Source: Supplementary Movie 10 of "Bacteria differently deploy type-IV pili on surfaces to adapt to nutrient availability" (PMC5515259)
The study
The authors track single Pseudomonas aeruginosa bacteria on surfaces under different nutrient conditions, sort their type-IV-pili-driven movement into four classes, and compare these with where the cell keeps FimX, a protein required for pilus assembly.

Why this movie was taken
It is one of a set showing RFP-tagged FimX in an example cell of each class, here a single cell on glass. The strain is probably ΔfimX carrying pDimer2-FimX; the legend does not state strain or medium. Top panel: brightfield with the fluorescence image overlaid (spinning-disk confocal); the fluorescence reports RFP-FimX. In another figure of the paper, yellow lines mark the trajectory of the leading pole; the yellow mark here is probably the same, but the legend does not say. Bottom panel: a plot, filled in during the movie, of FimX fluorescence intensity (axis 0 to 600, units not given) against time (axis labelled 0 to 600 s). There are 61 frames, so about 10 s apart if they span the axis. No scale bar. Other dark objects in the field are not identified.

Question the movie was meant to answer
How does the cell behave on the surface, and how much FimX signal does it show, where, and does this change with time?

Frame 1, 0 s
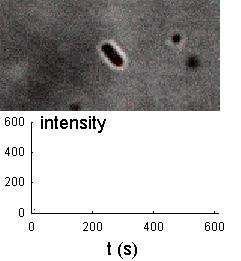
A single *P. aeruginosa* rod rests on glass, and the experiment asks whether its surface movement goes with where it keeps FimX and how much it has. From other work, type IV pili are polar filaments that the ATPase PilB extends and PilT retracts; a pilus that has gripped the surface pulls the cell as it shortens. FimX, a cyclic-di-GMP-binding protein that interacts with PilB, promotes pilus assembly and often gathers at the leading pole, so a bright polar focus would mark a likely site of pilus building. If the strain is ΔfimX carrying the plasmid, RFP-FimX is the cell's only FimX.

At the start the cell lies flat, with its long side against the glass and both poles in view, and has no obvious division constriction. RFP-FimX is very faint: the half of the cell nearer the two small dark objects looks slightly richer, but neither pole holds a distinct focus, and the first plotted intensity is close to zero. The cell therefore shows little FimX and no clear polarity that would predict a leading pole. Low FimX probably means few pili, but pili are not labelled here, and one frame cannot show whether the cell is moving.

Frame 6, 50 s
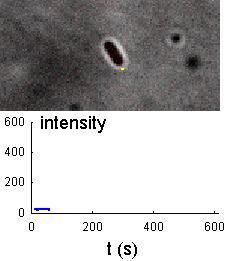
The cell turns slightly and then stays put, as if held near one pole. Within the first 10 s its unmarked pole swings by about a tenth of the cell's length while the pole nearer the two dark objects hardly moves, so the rod pivots by six or seven degrees. It then keeps nearly the same position and angle until 50 s. The trajectory mark stays a dot beside the nearly fixed pole, so if it follows the "leading" pole, that pole has led the cell almost nowhere.

Adhesion near the marked pole, perhaps through surface adhesins or a pilus that is not retracting, would allow such a pivot. One brief pilus pull could have swung the other pole, but so could fluid drag or thermal motion on a loosely held cell.

RFP-FimX remains scarce: its plotted intensity is flat near the bottom of the axis, and no lasting polar focus forms. The turn therefore came without a visible FimX build-up, and the lack of travel fits little pilus assembly without proving it.

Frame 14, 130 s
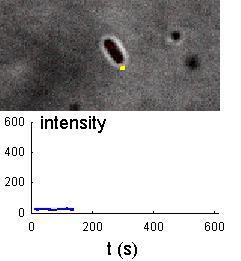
The cell stays attached and makes no net progress across the glass, now for more than two minutes. It lies flat and keeps the same overall angle, apart from two brief swings of the unmarked pole, near 70 and 100 s, that turn the rod by about three degrees and are undone within 10 s. Such quick give and return suggests a slightly loose far end rather than directed pulling. The cell's slow shift is shared by the smaller nearby dark object, so drift of the field explains it better than crawling. In other work, P. aeruginosa pili have been reported to retract at 0.5 to 1 micrometre per second, and at nearer 0.1 to 0.3 when they drag the cell (PMC11125545); even at the lower speed, a few productive pulls would have moved the cell visibly in this time.

RFP-FimX stays low, with plotted intensity wavering slightly near the bottom of the axis. Faint patches inside the cell change from frame to frame, but none persists at a pole. The longer pause strengthens the link between scarce, unpolarised FimX and immobility. The cell probably assembles few pili, though firm adhesion or pili that fail to retract could also hold it still.

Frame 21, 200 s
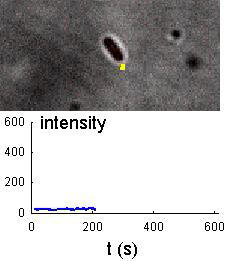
The cell remains stuck to the glass, but its far end gives way once more. Between 140 and 160 s the unmarked pole swings a short way, turning the rod by about five degrees, and by 180 s it has swung most of the way back; the marked pole hardly moves. The cell therefore still holds best near the marked pole, with weaker contact along the rest of its body, probably through surface adhesins that let go and re-bind. Thermal motion, fluid drag or a short pilus pull could each have moved the freer end. The slow shift of the whole cell is again matched by the smaller nearby object, so it is better explained by drift than by a pilus pull, and the trajectory mark thickens without becoming a path.

RFP-FimX wavers slightly, but its plotted intensity neither climbs nor falls steadily, and no lasting polar focus appears. The swing thus came without FimX gathering at either pole. With a signal this close to the bottom of the axis, some of it may be background or autofluorescence, so small fluctuations cannot be read as FimX dynamics.

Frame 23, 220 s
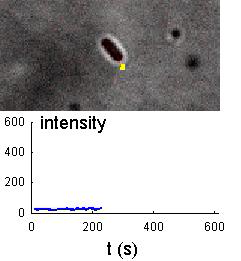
The cell pivots again by a small amount, so it is still held mainly near the marked pole. Between 200 and 220 s its unmarked pole swings a short way in two steps, turning the rod by about four degrees in the same direction as the swing at 150 s. The marked pole and the smaller dark object barely shift, so field drift does not explain the turn. Any contact along the body must be weak enough to slip or release.

One adhesive bond letting go would free the far pole to be turned by thermal motion or fluid drag, or a brief pilus pull could turn it, although the cell gains no ground. The study's own movies keep the pull in play: a cell lacking both pili and flagella turned by only about one degree in any 10 s, whereas another stalled cell turned by up to about four. They are single cells that may simply be stuck to different degrees, so this does not settle the cause.

RFP-FimX neither rises appreciably nor gathers at a pole, and its plotted intensity stays near the bottom of the axis, so the turn needs no visible FimX recruitment.

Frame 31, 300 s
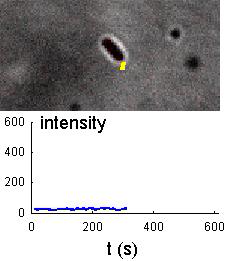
The cell stays attached without crawling, halfway through the recording, while its far end shifts a little to and fro. By 240 s the rod has eased back by two or three degrees and it holds that angle for almost a minute; between 290 and 300 s the unmarked pole swings out again and turns the rod by about four degrees. Contacts along the body therefore seem to re-form for tens of seconds and then slip.

The trajectory mark lengthens only slightly, and toward the cell body rather than ahead of the marked pole. A pilus pulling from that pole should draw it outward. The lengthening follows the direction in which the field drifted earlier, so it is not the start of a run; a weak pull from the opposite pole cannot be excluded.

RFP-FimX stays scarce: its plotted intensity dips slightly late in the interval and recovers, within its earlier wavering, and no pole gains a lasting focus. Five minutes on the surface have therefore not triggered visible FimX accumulation or polarisation in this cell.

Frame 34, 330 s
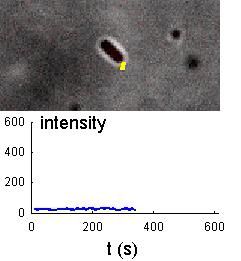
The cell pivots again, so the far part of its body is still only weakly held. Between 310 and 330 s the unmarked pole swings a short way, most of it by 320 s, turning the rod by roughly five degrees and adding to the turn at 300 s. The marked pole shifts much less, and the smaller nearby object barely moves, so field drift does not explain the turn.

Pauses broken by small, quick turns fit adhesive bonds near one pole that last while those along the body occasionally slip, leaving thermal motion or fluid drag to turn the cell. A brief pilus pull at the free pole remains possible, but the trajectory mark does not lengthen.

RFP-FimX again shows no lasting polar focus, and its plotted intensity only wavers near the bottom of the axis, so this turn too comes without visible FimX recruitment.

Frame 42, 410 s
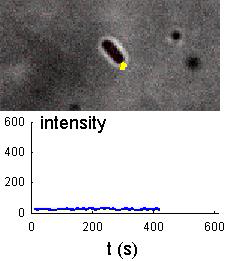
The cell swings back and then holds still, the longest steady spell so far. Between 330 and 340 s its unmarked pole returns by about a tenth of the cell's length, turning the rod by nearly five degrees in the opposite direction to the turns at 300 and 320 s. The rod then keeps its angle to within half a degree until 410 s. A body that can swing by several degrees and then sit this still has probably re-formed its contacts along the glass while the bond near the marked pole held. The cell's slow displacement from about 370 s is shared by the smaller nearby object and is better read as drift.

The trajectory mark broadens slightly without extending, so no sustained pilus pull is evident. Thermal motion or fluid drag could have tipped the freer pole back, and a short pull from that pole could too.

RFP-FimX stays near the bottom of the intensity axis, with only faint, shifting patches and no lasting polar focus. Nearly seven minutes of scarce, unpolarised FimX thus accompany almost no displacement, a consistent association that still does not show low FimX to be the cause.

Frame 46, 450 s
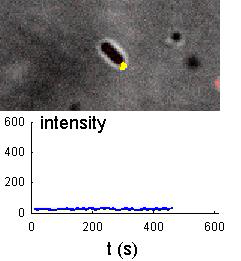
The cell keeps still until 440 s and then pivots while staying held near the marked pole. Between 440 and 450 s its unmarked pole swings a short way, turning the rod by about four degrees and bringing it back close to its angle at 330 s. The smaller nearby object does not move with it, so a contact along the body has probably slipped again after about 100 s of hold. The trajectory mark does not lengthen, so there is still no sign of a productive pilus pull.

RFP-FimX stays scarce in this cell, with no polar focus; its plotted intensity remains within its earlier wavering. A much brighter fluorescent patch appears at the field edge beyond the larger dark object, absent 10 s earlier. It may be part of another cell, swimming or drifting in with more RFP-FimX, but no cell body is resolved, so debris is possible. Either way, the overlay can display a strong signal, which makes this cell's faintness less likely to come from display settings alone.

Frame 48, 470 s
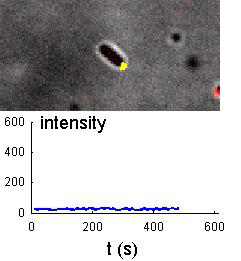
The cell goes on turning slowly while staying held near the marked pole, and a probable neighbour now shows what strong, localised FimX looks like. Between 450 and 470 s the unmarked pole swings on in the same direction as at 450 s, turning the rod by about four degrees in two small steps, while the marked pole shifts less. The trajectory mark does not lengthen, so slipping body contacts explain this better than a productive pilus pull. RFP-FimX in this cell stays near the bottom of the axis, without a polar focus.

At the field edge, the fluorescent patch is now a bright focus capping a dark body with a pale rim like this cell's. That makes debris less likely than I allowed at 450 s, and its slow shift over 20 s, about a third of the tracked cell's length, argues against free swimming. It is probably a second bacterium on or near the glass with FimX at its inward-facing pole, perhaps leading it by pilus pulls, but too little of it is visible to tell.

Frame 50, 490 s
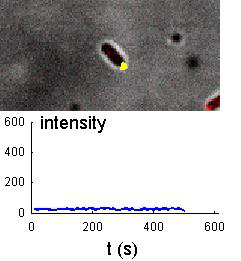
The neighbour now crawls farther into view with its FimX-rich pole in front, while the tracked cell only pivots. The neighbour's bright pole first slides along the field edge, then moves inward with more of the rod following, covering roughly half of the tracked cell's length in 20 s. This supports my 470 s suggestion that this pole leads, and the pace suits pili repeatedly pulling from it, although no pili are visible and a brief view cannot exclude passive dragging.

Between 480 and 490 s the tracked cell's unmarked pole swings back, turning the rod by about six degrees in the opposite direction to its turns since 440 s, while its marked pole holds. A loosely held far end that can be tipped either way explains this better than one pilus hauling steadily in one direction.

The tracked cell forms no polar FimX focus. Its plotted intensity dips at 490 s, yet its body looks slightly richer in RFP-FimX, so the dip probably reflects measurement or display scaling rather than FimX loss. Two cells on one surface thus differ in both FimX polarity and movement, which fits the proposed link without proving cause.

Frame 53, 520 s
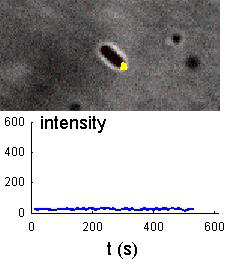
The tracked cell stays tethered and pivots once more, while the FimX-rich neighbour leaves the field. After holding to 500 s, the tracked cell's unmarked pole swings out again and by 520 s has turned the rod by about six degrees, undoing the return at 490 s; the marked pole shifts less, and the smaller nearby object moves too little to explain this as drift. Another slipped body contact remains the simplest reading.

The neighbour is already partly gone at 500 s and leaves only a trace at 510 s. Its bright pole seems to exit first across the near edge, with the body following, which would fit continued crawling behind that pole, but sideways sliding or detachment is also possible. My case for pilus pulling there therefore remains provisional.

RFP-FimX in the tracked cell still forms no polar focus. Its plotted intensity recovers by 510 s as its body looks fainter, supporting my view that the 490 s dip was not FimX loss; the bright neighbour may have affected the background estimate or scaling.

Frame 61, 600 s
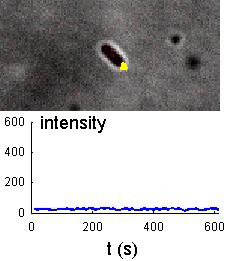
The cell ends the ten minutes still tethered near its marked pole, having only swung about it and gained no ground. Its unmarked pole now rocks to and fro: the rod turns back by about five degrees by 540 s, out by four by 570 s, back by four at 580 s, out by five at 590 s and partly back at 600 s. The far end has thus become more restless than during its steady spell from 340 to 440 s. Repeated reversals suit thermal motion or fluid drag on a loosely held body better than directed pilus pulls, though short pulls in alternating directions could look the same. The trajectory mark remains a compact dot, and the marked pole ends within about a twentieth of a cell length of where it was.

RFP-FimX stays near the bottom of the axis, without a rise, a loss or a lasting polar focus; the slightly richer body at 600 s lies within earlier flicker. A faint fluorescent trace at the field edge at 530 s may mean the neighbour lingered just outside, making detachment at 510 s a little less likely.

Scarce, unpolarised FimX therefore accompanies a cell that pivots but does not travel. The cell probably makes few productive pilus pulls, but with pili unlabelled, adhesion or failed retraction could also hold it, and one cell cannot show cause.

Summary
In other work, type IV pili extend from a *P. aeruginosa* pole, grip the surface and retract to pull the cell, and FimX promotes their assembly through PilB (PMC5595344). Here the rod stays flat on glass for 600 s with little RFP-FimX and makes no net progress. Its unmarked pole turns it six or seven degrees by 10 s. It then swings the opposite way and partly returns at 140–180 s, and drifts on in that second direction in steps of about four or five degrees (200–220, 290–300, 310–330, 440–450 and 450–470 s), with clear returns at 330–340 and 480–490 s. It holds almost perfectly still from 340 to 440 s and rocks to and fro after 500 s. Adhesion near the marked pole with weaker, renewable contacts along the body explains this best. The movie's legend classes the cell as bipolar-attached and stalling, which agrees with both ends staying down; the unequal hold of the two ends is my reading. The cell's slow displacement until about 250 s, away from the mark and back, is shared by the smaller object, so it is mostly field drift. The larger object stays put and may lie in the optics. From 450 to 510 s a FimX-bright neighbour crosses the field edge.

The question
The tracked cell is essentially stationary: it swings about one end but does not travel. Its FimX signal is low, roughly 20–40 on the 0–600 axis from start to finish, with no lasting focus at either pole and no trend. On the same axis, this study's crawling and wiggling example cells read about 100 to 600 and carry clear polar foci. The 0, 200, 330, 470 and 600 s frames show this, and the compact mark and flat trace at 600 s summarise it. The movie answers the descriptive question clearly for this one cell. It only partly addresses the proposed link: low FimX accompanies immobility, but pili are unlabelled and nothing was manipulated. The body is slightly brighter than the nearby dark objects, so some signal belongs to the cell. The brighter example cells fade during their movies, probably in part by bleaching, whereas this trace stays flat; much of it may be background or autofluorescence, and weak polar FimX could be missed.

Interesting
First, the neighbour carries a bright polar FimX focus and moves pole-first at 470–490 s, while the tracked cell has almost none. On agar, 81% of stationary cells kept FimX at both poles (PMC5595344), so this cell stalls with scarce FimX rather than balanced FimX. Cells may differ in plasmid expression, cyclic-di-GMP or history. The contrast is clear, but its cause is unknown; a second reporter on the plasmid, plus a cyclic-di-GMP sensor, could separate these.

Second, the cell swings about one end in small, reversible steps. One pole may be more adhesive, for example through its flagellum, a non-retracting pilus or polysaccharide. What drives the swings is open: thermal motion or flow could, but a cell without pili and flagella in this study turned only about one degree per 10 s, against up to six here. Occasional pilus or flagellar activity, or simply looser attachment, would each account for the difference. I am moderately confident of the stronger polar hold and unsure of the driver. Faster imaging of pilus-, flagellum- and Psl-deficient mutants, with flow controlled, would test it.

Third, the rod shows no clear lasting elongation or constriction in ten minutes, whereas a cell doubling every 30–40 min should lengthen by about 20%. It might be growing slowly, linking low FimX to physiological state. Confidence is low at this resolution; longer imaging with a growth reporter would tell.

